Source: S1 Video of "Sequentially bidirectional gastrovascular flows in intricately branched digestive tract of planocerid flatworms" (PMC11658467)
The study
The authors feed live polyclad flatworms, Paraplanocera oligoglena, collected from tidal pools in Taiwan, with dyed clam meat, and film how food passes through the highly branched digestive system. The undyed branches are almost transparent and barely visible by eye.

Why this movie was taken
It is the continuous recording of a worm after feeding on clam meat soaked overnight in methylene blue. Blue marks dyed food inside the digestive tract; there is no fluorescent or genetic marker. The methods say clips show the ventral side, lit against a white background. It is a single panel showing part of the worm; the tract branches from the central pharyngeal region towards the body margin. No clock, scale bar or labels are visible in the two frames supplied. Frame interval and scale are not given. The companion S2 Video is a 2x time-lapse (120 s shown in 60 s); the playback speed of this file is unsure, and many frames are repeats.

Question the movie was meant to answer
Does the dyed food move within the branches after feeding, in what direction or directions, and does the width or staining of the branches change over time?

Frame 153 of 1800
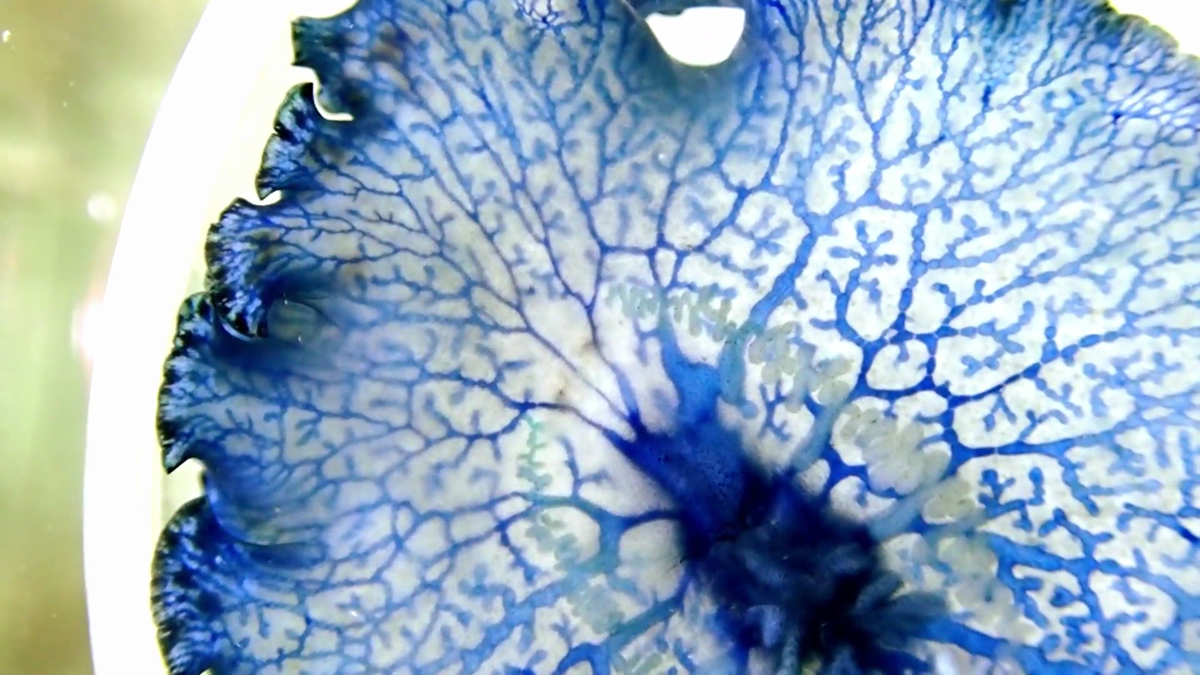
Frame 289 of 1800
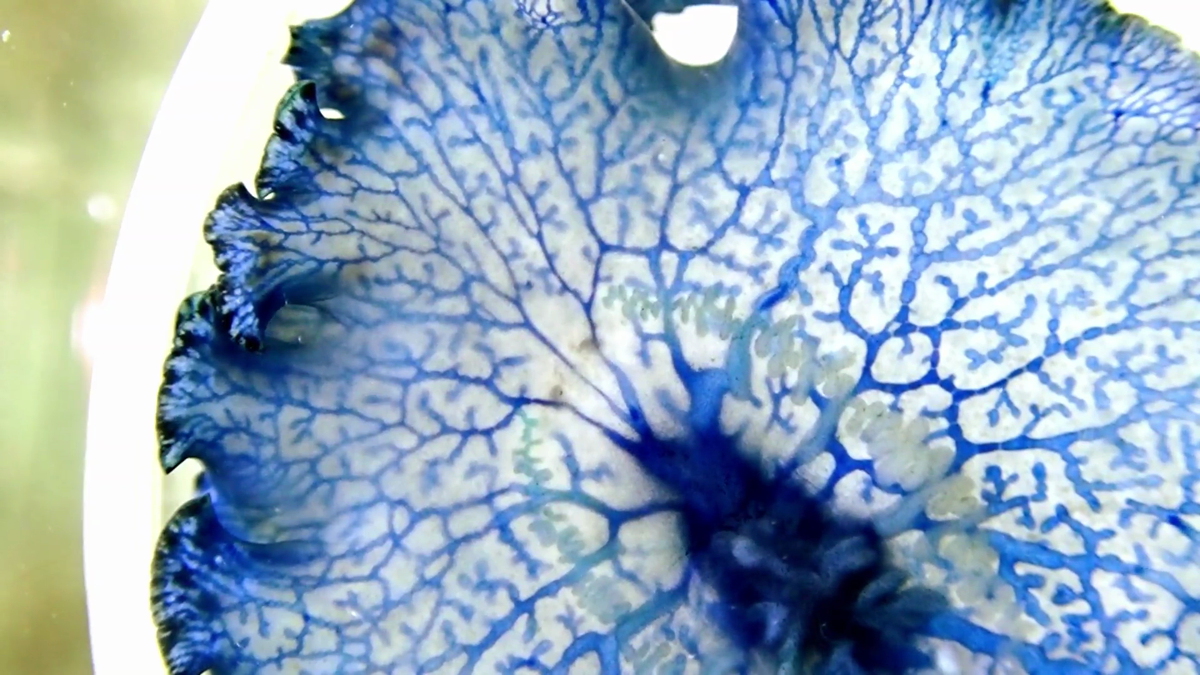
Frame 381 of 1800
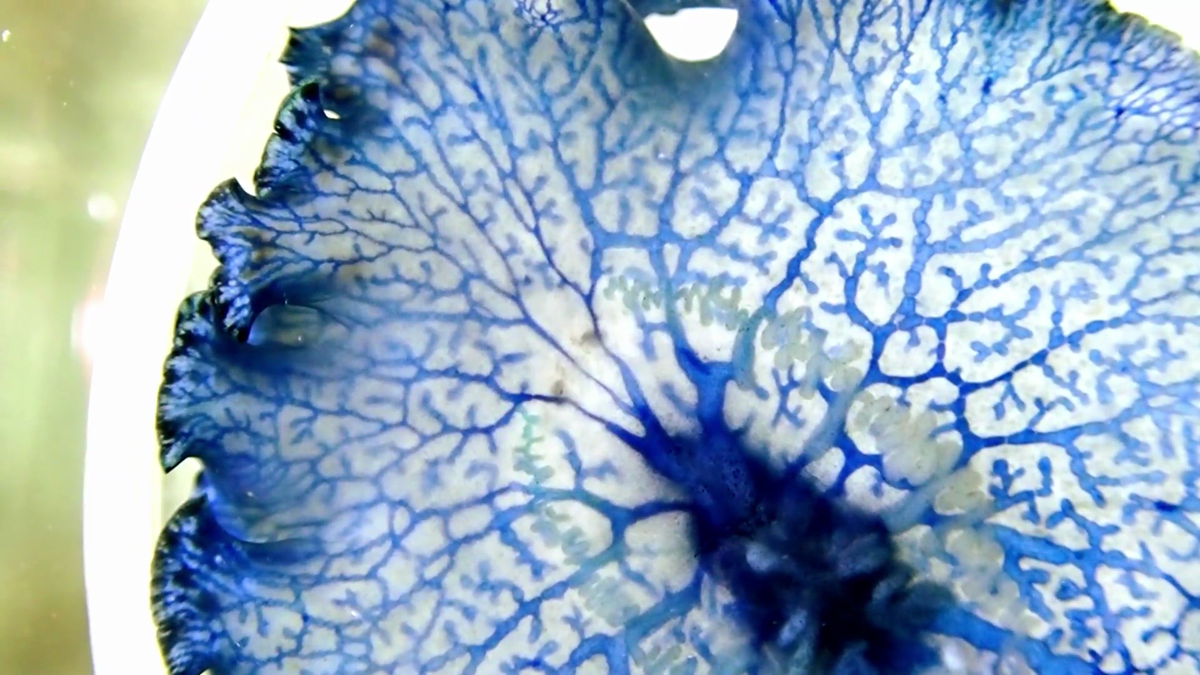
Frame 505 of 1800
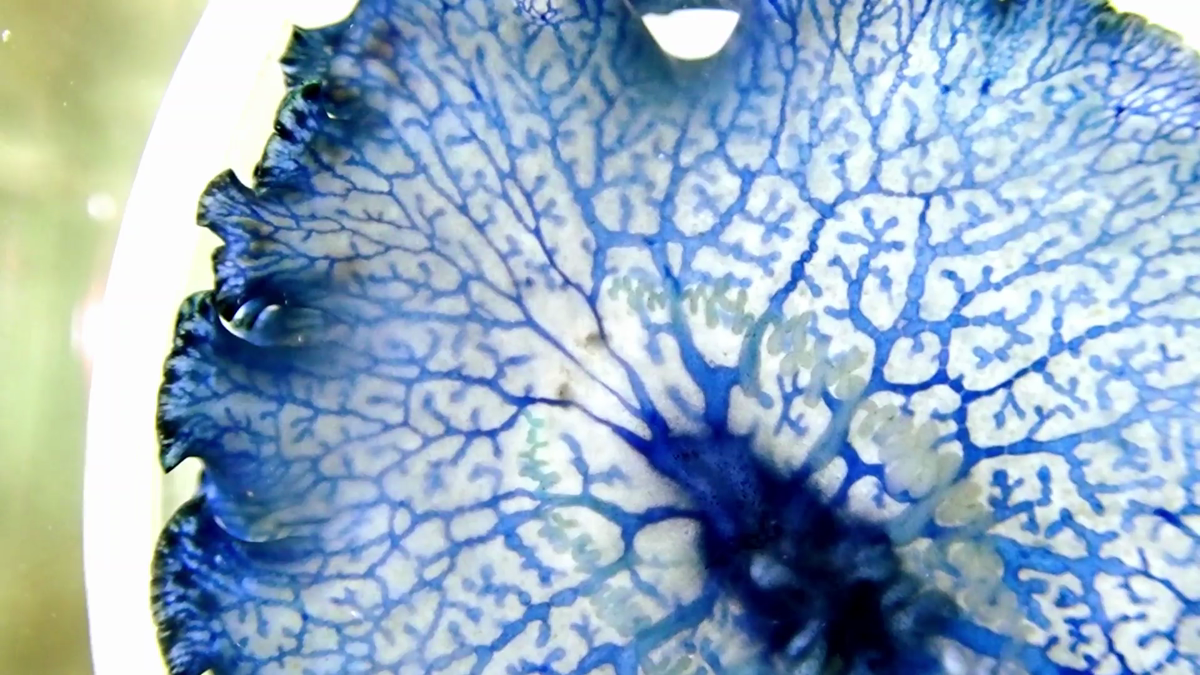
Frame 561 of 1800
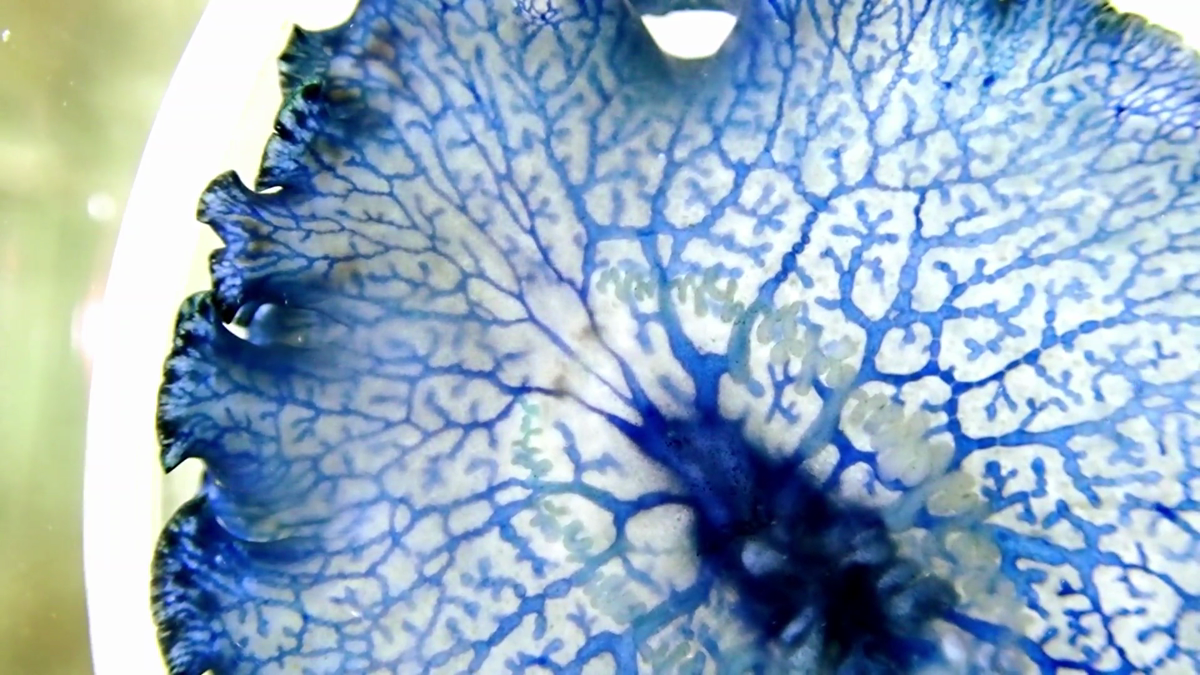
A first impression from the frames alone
One dense food parcel goes out along one branch, comes back, and is sent into the opposite branch without re-entering the intestine. Seen: a dark body in the neck (206) appears as a streak in the trunk beyond the coils (289-308), lies across the fork (360), then along the opposite arm (381-411), and has left the fork by 505. The trunk it left turns narrow and beaded. Inference: each branch is two-way and a fork can work as a switch, so food can be exchanged between branches before reaching the tips. This explains why a snapshot of stain cannot reveal transport direction.

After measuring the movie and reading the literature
Flatworm gut fork passes food between branches
In one fed flatworm, at one fork of the gut, a dense lump of dyed food went out into one branch, came back, and crossed into the sister branch without any sign of returning to the central gut.

One parcel, at one fork, in one worm: that is the whole count. Not tested: pressure, plain fluid flow, or any replicate.

A polyclad's gut is a blind, branching tree, so food must leave each branch by the way it came in. The simple picture is that contents go out from the central intestine and back to it. Here a dense parcel did something else. It left the intestine by the neck, entered the right arm, passed under the uterine coils and stopped in the trunk beyond at frames 271-316; it then reversed, crossed the fork and lay in the left arm by 379.

The coils were the weak point, because one parcel could be exchanged for another beneath them. In the red channel the streak is visible there at every available step outward (253-268) and inward (316-343). Its integrated dark contrast is similar before and after the crossing (52-62 and 56-61). The neck gives a peak of 0.27-0.36 while the parcel passes and stays at 0.10-0.20 in 90 of 90 later frames to 520. The stated refutation, a fresh parcel from the intestine, fails. A smaller body crossed just ahead; a thin speck did not cross.

Cause is inferred. As the parcel returns, the right trunk narrows (21.5 to 12 px) and the left network widens (8.5 to 15.5 px). Their correlation in the episode, -0.96, was matched by 0 of 560 time shifts. But other measurements go against a standing opposition: the left arm's -0.88 was matched by 8% of shifts, whole-movie levels correlate at +0.11 to +0.62, and the one sister pair measured in S2 gave +0.26 overall. Two independent slow rhythms could have produced the same moment. The neck stays visibly open, so no valve is shown, and 'switch' describes only the outcome. 'Each branch is two-way' goes beyond what was counted.

S2 shows evenly stained marginal branches, so it cannot repeat the parcel test.

The source paper reports two-way flow in a single tract (Fig 5) and plots volume along consecutive orders (Fig 6), where connected segments sometimes change oppositely. Fig 7 and S2 Table give contraction periods by order only; Figs 2, 4 and 8 do not address it. A referee's question about how branches relate went without branch-by-branch data. In hydroid colonies, pressure-led routing of particles is already known (PMC4567339). What is left as new is one direct transfer between sister branches of a flatworm gut. Coloured beads, with several forks filmed, would test it.

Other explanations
1) A new parcel from the intestine: rejected; the red channel follows the streak out of the right arm and the neck holds no comparable dark body in 90 of 90 kept frames. 0.03.
2) Wall fold or contraction ring rather than material: unlikely; it lies off-centre in a wide lumen, turns, and keeps similar integrated contrast over more than 150 px. 0.03.
3) Drift, focus or splice: rejected; fixed pigment bands drift slowly while the parcel moves and reverses. 0.01.
4) Main intestine or whole-body squeezing drives the flow: not excluded; neck width fell from about 39 to 31 px from 253 to 325, but the measure is noisy. 0.2 as main driver.
5) A closed valve at neck or fork: not shown; neck looks open. 0.15.
6) Two slow, independent branch rhythms that happened to be opposed: compatible with the whole-movie correlations; the crossing would still be real, but not coordinated. 0.4.

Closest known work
Nearest: PMC11658467 (opened, source paper): same animal and movie, two-way flow in the same tract. Left as new: direct transfer of one parcel between sister branches at a fork, seen once.
PMC4567339 (opened at keyword passages): Podocoryna hydroid colony; particulates enter, lodge in and leave a stolon loop, flow is expected to follow pressure differences at junctions without valves, later delivery favours some stolons. Same principle of routing in a gastrovascular network; differs in phylum and in being polyp-pumped.
PMC4659590 (opened at keyword passages): Podocoryna gastrovascular flow and its block; no two-branch transfer in the passages read.
PMC8319451 (opened by keyword, no match): uninformative. PMC9352040 (not opened, abstract only): jellyfish canal anatomy.
Searches gave no flatworm paper on branch-to-branch transfer; they cover titles and abstracts of open papers, so older polyclad work is not excluded.

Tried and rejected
Transient-dark map of both movies and right-side crops of S1: no second clear parcel transfer; the map is too full of wall motion to count, so absence elsewhere is not established. Neck width: noisy, not used for the claim. Automatic tracking back into the neck failed before 256 because its path excluded the neck. Integrated contrast could not be compared under the coils. The dark body returning at 1380-1640 cannot be identified as the same parcel, which was lost among static dark spots after about 550. Shift test: supports opposition of right trunk and left network in the episode (0 of 560), does not support it for the left arm (8%), and whole-movie correlations go against a standing opposition. The shift test was made on the window chosen because of the parcel.

